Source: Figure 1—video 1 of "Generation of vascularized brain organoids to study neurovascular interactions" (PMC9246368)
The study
The authors grow vessel organoids from H9 human embryonic stem cells expressing GFP. Embryoid bodies are directed to mesoderm, then towards endothelial cells, embedded in Matrigel at day 12 and cultured with VEGF and neural supplements. In other experiments they are combined with brain organoids.

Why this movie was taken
It is part of the basic description of vessel organoids alone, here at day 40. Phosphate-buffered saline is microinjected with continuous pressure, through a glass-type electrode of 500 nm inner diameter, into the lumen of a vessel-like structure. Single panel; it looks like transmitted light with no fluorescent marker, though the imaging mode is not stated. The tapered object entering from the right appears to be the injection electrode. The stated scale bar (lower left) is 2 µm. Frame interval and duration are not stated and no clock is printed.

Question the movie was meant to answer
How do the vessel-like structures and their contents respond to injected fluid, and what does this indicate about their connectivity and integrity?

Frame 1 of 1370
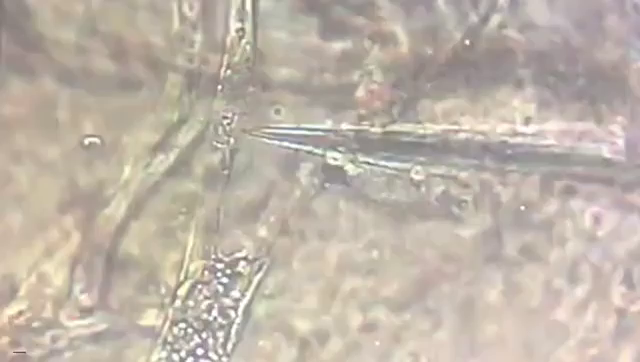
The vessel organoid has built tube-like structures that branch through its surrounding tissue and matrix. In such cultures, VEGF drives mesoderm-derived endothelial cells to sprout, join and hollow out into tubes, often with mural cells around them. With no heart or perfusion, nothing pumps fluid through the tubes, so cells or debris shed into a lumen would tend to stay there. Pushing saline in tests whether the lumen is open, where it leads, and whether its wall holds. Contents swept along a tube would indicate a continuous path, while swelling would suggest a blocked end and escape into the tissue a leak.

At this point the electrode tip lies against, or just inside, a slender tube, where a small cluster of granules sits; one still image cannot show whether the tip is in the lumen or whether fluid is already flowing. Further along, the tube appears to widen into a segment packed with refractile particles between two distinct walls. By the stated scale bar they are about a micrometre across, which suggests debris, vesicles or cell fragments rather than whole cells, although their identity is unmarked. A neighbouring tube approaches near the injection site and looks largely clear, but whether their lumens connect is unknown.

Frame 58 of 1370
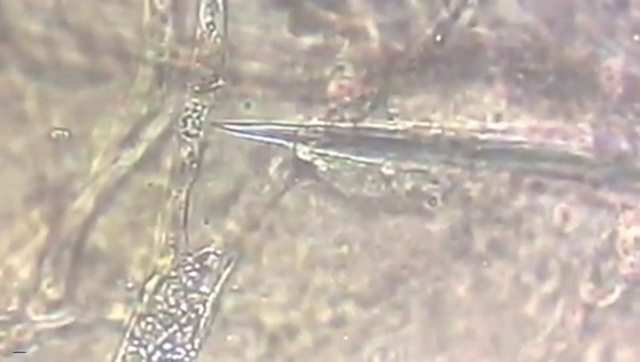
The vessel-like tube shows no clear response to injection yet. The wide segment remains densely packed with particles, and neither a directional stream along the lumen nor a lasting swelling of the wall can be made out. The neighbouring tube also keeps its shape and clear interior. Electrode, tubes and surrounding tissue shift together, so this is movement of the whole field rather than saline pushing on the vessel.

A change of focus, mostly early in the interval, brings the narrow stretch below the injection site into better view. It now looks like a slim, walled tube holding a few granules and leading toward the packed segment, which strengthens the case that the two are one vessel, though not that the lumen is open throughout. The sharper granule cluster beside the tip is therefore not good evidence of inflow. The tip still appears beside this cluster, so saline may not yet be entering the lumen, or the dense contents may be resisting it.

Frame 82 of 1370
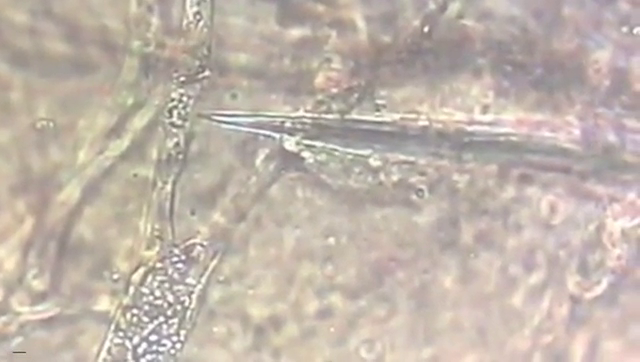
The vessel still shows no resolvable response to the saline. The granule cluster beside the tip stays in place, the narrow stretch below it keeps its calibre, and the wide segment remains packed up to its shoulder without bulging. The particles there look finer and differently arranged, but focus also shifts slightly and they cannot be followed one by one. Local jostling is possible, while a sustained stream is not evident. Tubes, tissue and electrode again move together, so the tip has not visibly advanced through the wall.

The slight refocus makes clearer a faint strand running from near the shoulder of the packed segment toward the tissue beneath the electrode. It may be another branch, which would give injected fluid an alternative route, but it could equally be a solid cell cord or a tube passing at another depth. The unchanged wall and contents fit a tip still outside the lumen, too little inflow to see, or resistance from packed material; they do not yet test the vessel's connectivity or integrity.

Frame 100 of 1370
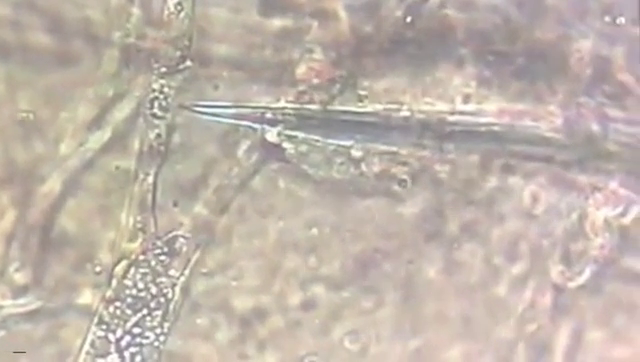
The vessel still holds its contents in place, with no sign that saline is driving them along the lumen. A bright clump of particles just inside the shoulder of the packed segment can be followed through the interval and keeps its position relative to the wall, as does the granule cluster beside the electrode tip. Steady flow through this part of the lumen would be expected to carry loose particles away, so flow here is either absent or too weak to move them. The other particles look larger and more separate, but a slight refocus can explain that.

The wall shows neither bulging nor collapse, and the narrow stretch keeps its uneven calibre. The tip and vessel again move together, with no visible puncture. Probably the tip has not yet opened into the lumen, although packed or mutually adherent contents could also hold still against a small inflow.

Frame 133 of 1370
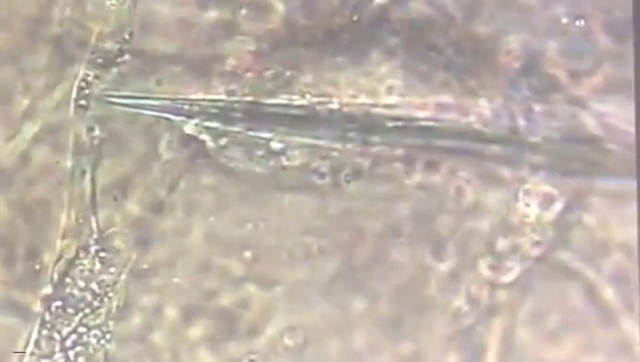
The vessel wall is now yielding under the electrode. As the tip advances by roughly 2–3 µm, using the stated scale bar, the tube beside it bows away by about 1.5 µm relative to the stretches above and below, which are held back. Most of the bend forms in the first half of the interval and then deepens slowly. This is the first sign of load on the vessel rather than shared movement. The granule cluster travels with the bent wall, so its displacement is mechanical, not saline flow.

The tube bends without an obvious tear, suggesting a soft, deformable wall anchored along its length, probably by cell junctions, basement membrane and Matrigel. Tissue clinging beneath the electrode is dragged along too. A puncture too small to resolve cannot be excluded, but indentation before entry is the simpler reading.

Downstream, the segment stays packed and unswollen, so connectivity is still untested. The faint possible side branch has become indistinct, at least partly through refocusing.

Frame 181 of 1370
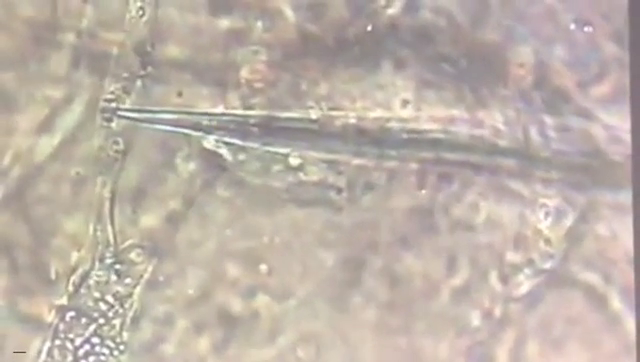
The electrode first closes onto the vessel, and the vessel then partly recovers as the electrode eases back. Early in the interval the gap between tip and granule cluster nearly disappears: the tip moves on by about a micrometre, yet the tube bows no further. The tip is therefore indenting the near wall, entering it, or slipping over the tube.

Late on, the loaded stretch, with its granule cluster and the granule just below, moves back toward the electrode by 0.6–0.7 µm, nearly half of its bend. The tip retreats by about 0.5 µm over the same frames, so the recoil is what an elastic, anchored wall would do as the load comes off. It is not independent evidence that the wall was pierced. The tip now ends among or against the granules, so entry is possible but unproven.

Saline has still not visibly moved the contents: the cluster remains beside the tip and the downstream segment stays packed without clear widening. Its larger-looking particles probably reflect refocusing.

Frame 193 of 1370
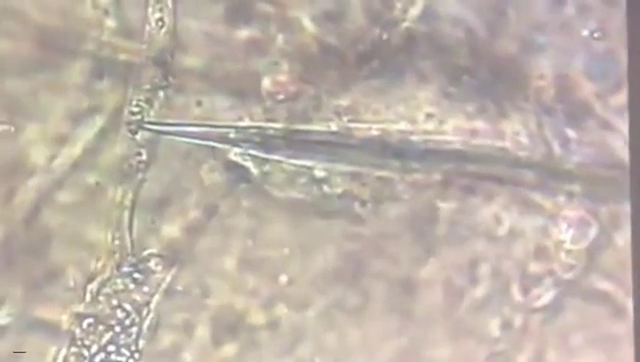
The vessel goes on springing back as the electrode is eased off, and shows no resolvable response to saline. Relative to the straight stretches of the tube above and below, the granule cluster returns by about another half micrometre while the tip retreats by about 0.7 µm. This continues the recovery already under way, so it is probably elastic straightening rather than unequal drift of tissue at different depths. Wall and tip moving together fits a wall following the load, a tip lodged in it, or one stuck to the outside, so entry remains unproven.

The contents are not being flushed: the cluster stays beside the tip, the narrow stretch keeps its calibre, and the packed segment keeps the same width below its shoulder. Its particles now show as rounded bodies with distinct rims, mainly because focus has changed. That look favours vesicles or fragments from shed or dying cells over amorphous debris, though nothing marks their identity. Connectivity is still untested.

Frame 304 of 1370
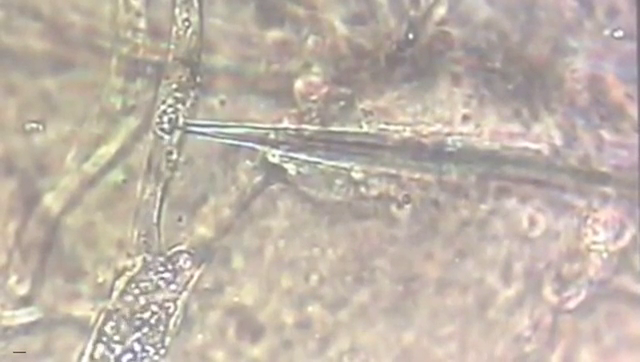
Contents of the packed segment shift inside a vessel whose walls stay still, the first internal movement seen. Late in the interval, over about a dozen frames, particles lying along the wall farther from the possible side branch move up to about a micrometre away from the injection site, while those beside the opposite wall barely move. The segment's wall and nearby tissue keep their appearance, so refocusing does not explain it. The granule cluster also becomes rounder, yet the rimmed body at the shoulder stays and the narrow stretch does not widen. A small pulse of saline reaching the lumen is possible, but so is a disturbance arriving from a connected tube outside the view.

Earlier, the vessel finished straightening. The tip eased back by about a micrometre, mostly before mid-interval, and the wall followed by roughly two-thirds of that before settling. The visible tip now ends at the near wall with the cluster just inside; its very end may be hidden within the wall.

The possible side branch is distinct again, running from the packed segment's shoulder to tissue under the electrode, and the neighbouring tube appears to meet the vessel near the cluster. Neither has been shown to carry fluid.

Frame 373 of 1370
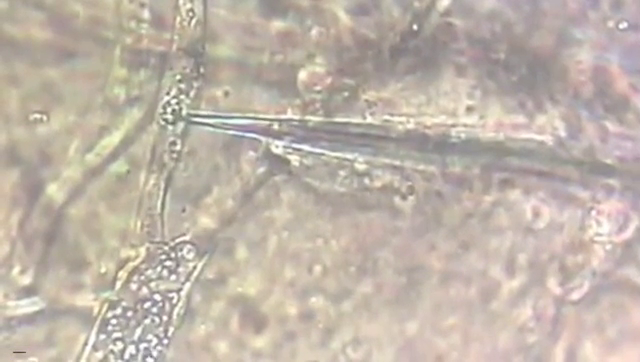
The contents of the packed segment keep rearranging at first, then settle. Early in the interval the particles away from the shoulder shift again and take up new neighbours, while the wall beside them and the surrounding tissue look unchanged. From about mid-interval they hold their pattern. The contents are therefore mobile rather than a solid plug, and something briefly moved fluid through that lumen. With no vessel swelling or sustained stream, a small, self-limiting pulse is the simplest picture; whether it came from the electrode or from elsewhere along the tube cannot be told.

The granule cluster, the granule below it, the tip and nearby tissue shift almost together. The tip remains at the near wall beside the cluster, without a fresh indentation, recoil or visible puncture. The narrow stretch keeps its calibre.

The rimmed body at the shoulder also stays in place, so contents there are adherent or lie outside the moving stream. The segment neither empties nor clearly swells. Little fluid can have entered, and this does not show that the vessel is blocked or its wall intact.

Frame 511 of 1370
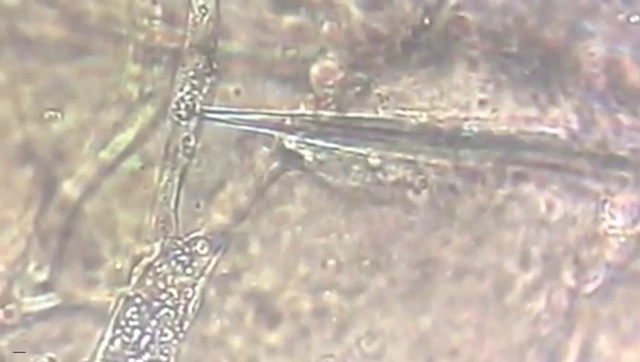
The vessel shows no clear response to saline. Its granule cluster, the granule below, the rimmed body at the packed segment's shoulder and nearby tissue shift by nearly the same amount, so the whole preparation is moving rather than contents flowing. The electrode travels with them, with its tip still at the near wall and no fresh indentation, recoil or visible puncture.

The rimmed body keeps its place against the shoulder, the narrow stretch keeps its calibre and the packed segment neither bulges nor empties. Its particles now hold their arrangement, so the brief shift seen earlier has not grown into a stream. The more distinct granules just above the cluster appear with a slight change of focus, so they are not good evidence of fluid spreading up the tube.

The longer this quiet lasts beside the tip, the less likely it is that an appreciable inflow is under way. The wall may still separate electrode and lumen, or the opening may be plugged, for example by the granules. Connectivity and wall integrity under pressure remain untested.

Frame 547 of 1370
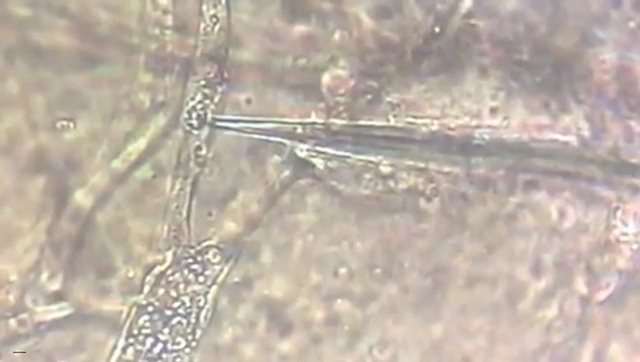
The vessel still shows no resolvable response to saline. The granule cluster by the tip, the granule below it, the rimmed body at the packed segment's shoulder and nearby tissue all shift by about the same amount, and the electrode moves with them, so the whole preparation is drifting. The tube has no new bend or recoil at the tip, and no puncture is visible.

The rimmed body keeps its place against the shoulder, the narrow stretch keeps its calibre, and the packed segment neither swells nor empties. Its particles look smaller and brighter at the end, but they keep their arrangement and the rimmed body's outline also changes, which points to refocusing rather than particles breaking up or being washed apart.

This adds another stretch without detectable inflow. A wall between tip and lumen, a clogged tip, or granules plugging the opening would all look the same. Whether the lumen is continuous and the wall holds pressure remains untested.

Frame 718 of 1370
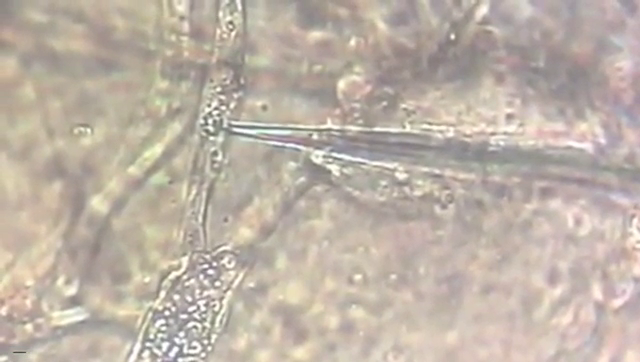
The vessel still holds its shape and contents, with no resolvable response to saline. The granule cluster, the granule below it, the rimmed body at the packed segment's shoulder and nearby tissue drift out, return, then drift further by nearly the same amount. The tip travels with them and stays at the near wall. This is the whole preparation swaying, and any strain on the tube is too small to detect.

Late on, the cluster's granules look more separate and those just above it are clearer. A little fluid loosening them is conceivable, but the packed segment's particles also become larger and more ring-like as focus changes, so refocusing explains both better. The segment neither bulges nor empties, and the narrow stretch keeps its calibre.

The vessel tolerates prolonged contact without visible tearing, which is consistent with a compliant, anchored wall. It does not show that the wall withstands internal pressure, nor that the lumen is continuous.

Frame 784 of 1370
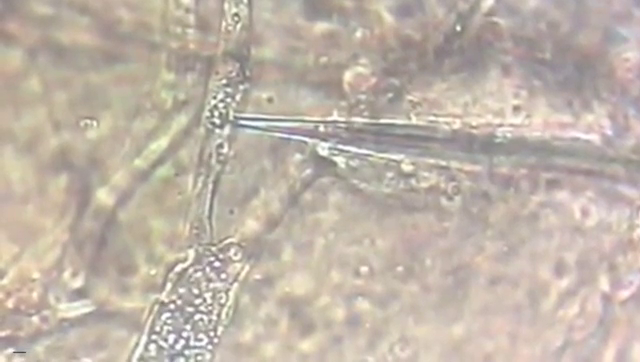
The vessel still shows no resolvable response to saline. The granule cluster beside the electrode, the granule below it, the rimmed body at the packed segment's shoulder and surrounding tissue sway back and forth together and end displaced by nearly the same amount. The tip moves with them and stays at the near wall, so the vessel shows no new bend, recoil or puncture.

The packed segment neither bulges nor empties, and the narrow stretch keeps its calibre. The segment's particles look finer at the end, while the rimmed body keeps its place, so a slight focus change is more likely than fluid stirring the contents. The cluster's granules, which had looked more separate, do not spread further along the tube, which gives no support to the idea that saline was loosening them.

A wall between tip and lumen, a blocked tip, or granules held together over its opening would all look like this, and the stillness does not choose between them. Connectivity and resistance to internal pressure are still untested.

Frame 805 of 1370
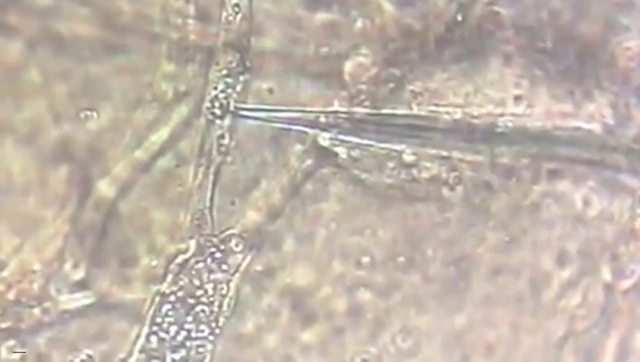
The vessel shows no resolvable response to saline over this short interval. The granule cluster beside the tip, the granule below it, the rimmed body at the packed segment's shoulder and surrounding tissue all shift by roughly a micrometre in the same direction, and the electrode moves with them. The whole preparation is drifting, with no new bend, recoil or visible puncture of the wall.

The rimmed body stays against the shoulder, the narrow stretch keeps its calibre, and the packed segment neither bulges nor empties. Its particles look larger and more ring-like again, most likely because focus has changed slightly.

The possible side branch now shows a broader, paler core between darker edges. That leans towards a tube rather than a solid cord, although refocusing on a cord could look similar. Nothing moves along it, so it remains only a candidate route, and the vessel's connectivity and resistance to pressure are still untested.

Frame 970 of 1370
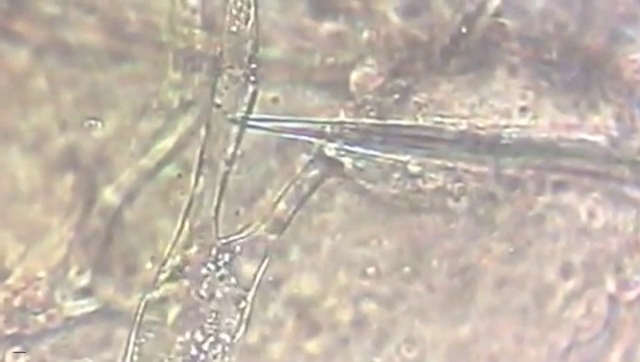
Saline has entered the lumen, and the vessel inflates. From about mid-interval the packed segment's particles creep away from the injection site along the wall farther from the possible side branch, leaving a clearer strip there, while surrounding tissue is unchanged. The cluster then loosens and, near the end, disappears from beside the tip within about three frames. The tip did not advance, and it now shows crossing the near wall. It was probably already inside with its opening plugged, though a wall giving way under pressure would look similar.

The response then spreads outward. The narrow stretch starts to widen, the rimmed body leaves the shoulder, the packed segment's walls part, and a few frames later the side branch opens. By the end the narrow stretch is about a quarter wider and still growing, and the tube on the other side of the tip is opening too. Fluid therefore runs both ways along a continuous lumen.

The former shoulder is now an open junction whose walls join the side branch, so that is a tube, almost certainly sharing the lumen. The neighbouring tube does not widen.

The wall stretches without an obvious rupture, although small leaks of clear saline would be invisible.

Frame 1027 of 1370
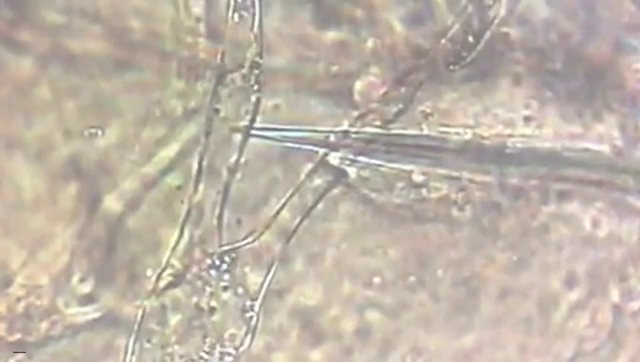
The vessel keeps inflating, more and more slowly, as saline spreads further along the network. The narrow stretch widens from about 4.6 to 5.4 µm, one and a half times its uninjected width, and the packed segment also broadens, most of it in the first half of the interval. No tear is visible and the tip stays across the wall. Slowing growth suggests that wall tension, with outflow and any leakage, is coming to balance the inflow.

Beyond the electrode, the particle-containing tube in line with the side branch now swells. Its walls sharpen and move apart to about 5 µm, beginning shortly after the side branch opened and before a mid-interval refocus. Tissue beside it changes far less. Together with walls appearing in the stretch between them, this makes it the branch's continuation and shows that fluid pressure reached it through a connected lumen. The neighbouring tube on the vessel's opposite side does not widen.

The packed segment continues to clear. Central particles thin out, leaving some in the crotch of the junction and along the wall. Refocusing exaggerates this, but remnants at the wall fit loose debris being displaced while stickier material, or debris in slower flow, stays behind.

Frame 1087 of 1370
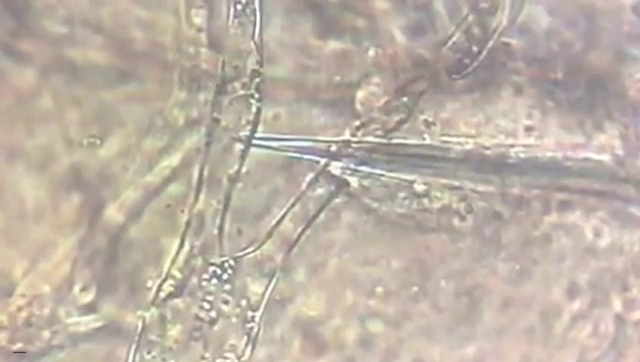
The vessel has settled into a steady inflated state. The narrow stretch keeps its expanded calibre and the junction with the side branch stays open, with almost no new widening, recoil or tear, while vessel, electrode and tissue drift together by roughly 1–2 µm. The electrode tip still crosses the near wall. Probably the stretched wall's tension now balances the saline pressure, with any further inflow matched by outflow or unseen leakage.

Most remaining contents are not being swept away. The clump in the crotch of the junction holds its place against the wall. The trail of particles below it rearranges, mainly in the first half, more than focus alone would explain, and also looks rounder as focus shifts. A bright particle in the swollen tube beyond the electrode creeps by about half a micrometre. Most displacement came while the walls were still expanding. The remnants may adhere to the wall or each other, or lie where flow is slow. Little net flow through a pressurised segment would also fit, so sustained perfusion is not shown.

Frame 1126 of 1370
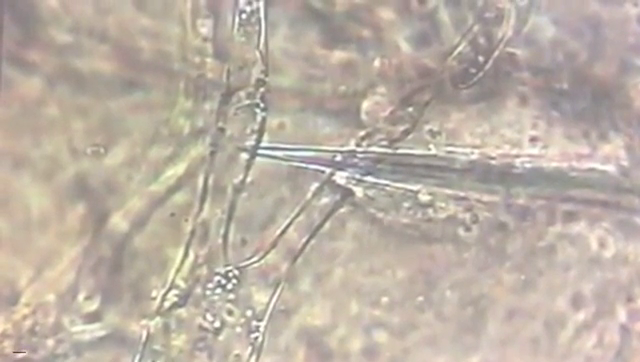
The vessel holds its inflated state, with no resolvable further widening, recoil or tear. The narrow stretch and side branch keep their calibre while vessel, electrode and tissue drift together by about 1–2 µm, mostly late in the interval. The electrode tip still crosses the near wall, so saline pressure is probably still balanced by wall tension and by any outflow or unseen leakage.

The clump in the crotch of the junction stays against the wall. It looks more compact and the particles below it more ring-like, but focus changes too, so this does not show flow gathering or stirring them. Persistent remnants again fit adhesion or slow flow there.

Beyond the electrode, paired walls still run between the side branch and the swollen, particle-containing tube in line with it, as expected for one vessel. That tube also keeps its width, and its particles keep their places. Pressure reached it, but steady flow through it is not evident.

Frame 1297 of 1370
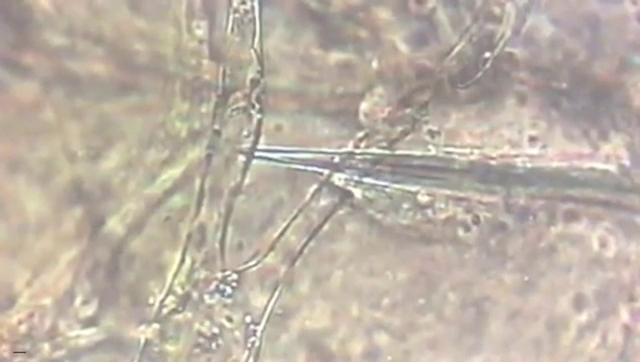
The vessel keeps its inflated calibre, with no further swelling, recoil or tear visible while the electrode tip remains across the near wall. Tubes, tissue and electrode sway together, so the pressure is probably still balanced by wall tension and any outflow or unseen leakage.

The main event is in the particle-containing tube beyond the electrode. For most of the interval one bright particle creeps toward the far wall, by about 0.6 µm, while the others hold roughly the same arrangement. Near the end, within about six frames, it jumps a further half micrometre and the particles beside it vanish. The tube's walls and the surrounding tissue look unchanged across that step, so refocusing is unlikely. Probably a brief movement of fluid carried loose debris along this tube, perhaps as an obstruction further on gave way, though where the particles went is not seen.

The clump at the junction stays in the crotch, again fitting adhesion or slow local flow. The wall's endurance under load is better supported than before. Fluid in the distant tube is mobile, but a steady stream through it is not shown.

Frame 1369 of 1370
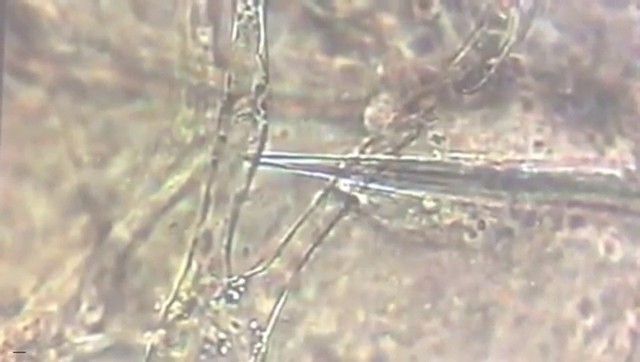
The vessel ends the movie still inflated. Its narrow stretch keeps the expanded calibre and the junction with the side branch stays open, while tubes, tissue and electrode sway together and finish about 1–2 µm displaced. The tip still crosses the near wall and no recoil or tear appears, so the lumen probably remains under pressure, balanced by wall tension and any outflow or unseen leakage.

The clump in the crotch keeps its place, as does a darker oval body in the widened stretch just above it. Debris stuck to the wall, a bulging wall cell or very slow flow would all fit. In the tube beyond the electrode, the bright particle stays by the far wall after its earlier jump and shows no further directed movement, so that displacement was a brief event rather than continuing flow.

Overall, the inflation and displaced contents show an open lumen running from the tip in both directions along the vessel, and through the side branch into the tube beyond the electrode. The wall stretches and holds its shape, but tight sealing, sustained perfusion and connection to the neighbouring tube remain unproven.

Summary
Endothelial cells in VEGF-driven vessel organoids typically form hollow tubes, but without a heart or perfusion, shed material can accumulate inside. Here a slender tube led into a wider segment packed with micrometre-sized particles, probably debris, vesicles or cell fragments. From frame 1 to about 100 the vessel showed no response. By frame 133 the tip had bowed the soft wall by about 1.5 µm; the wall recovered as the electrode eased back, by about frame 211. Around frames 292–322 the packed particles shifted by up to about a micrometre while the walls stayed still, then settled. After a long quiet, they crept away from the tip again from about 850. Between 949 and 952 the granules beside the tip vanished without the tip advancing, so a plug probably cleared, or the wall gave way. Inflation then spread: the narrow stretch and packed segment, the side branch from about 958–964, and the tube beyond the electrode from about 979. Widths levelled off by about 1030, with the narrow stretch one and a half times its earlier width, and stayed there to the end.

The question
The movie largely answers the connectivity part. The ordered opening in frames 949–1000, with displaced granules, shows one continuous lumen from the tip, both ways along the vessel, and through the side branch into the tube beyond the electrode. Tissue alongside changes far less, and the first openings precede a refocus near frame 994. The neighbouring tube does not widen, so its connection is unproven.

Integrity is answered only in part. Through frame 1369 the wall stays stretched without a visible tear, so it tolerates this load. Clear saline could leak unseen, and sustained flow is not shown.

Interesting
1. The narrow stretch distends from about 3.6 to 5.4 µm, slowing as it does, then holds. It may have been partly collapsed before, or its wall may be compliant, with little mural support. The distension is clear; its cause is uncertain. Stepped pressure and release, with staining for mural cells and basement membrane, would separate reversible stretch from lasting deformation.

2. Particles move in brief steps: in the packed segment around frames 292–322, and in the tube beyond the electrode at about 1279–1282, where several vanish while its walls stay unchanged. Others persist in the crotch of the junction. Small plugs giving way, with adhesion or slow flow holding the rest, would fit. The movements are clear; the plugs are a guess. Annexin V, DNA and membrane dyes could identify the particles; tracer beads and a pressure record could link steps to flow.

3. The neighbouring tube appears to meet the vessel yet does not inflate, although a more distant tube does. It may pass at another depth, have a separate lumen, or be stiffer or blocked. Confidence is low as to which. Injecting fluorescent dextran during confocal imaging of the GFP-expressing tubes would show whether it fills, and reveal leaks.

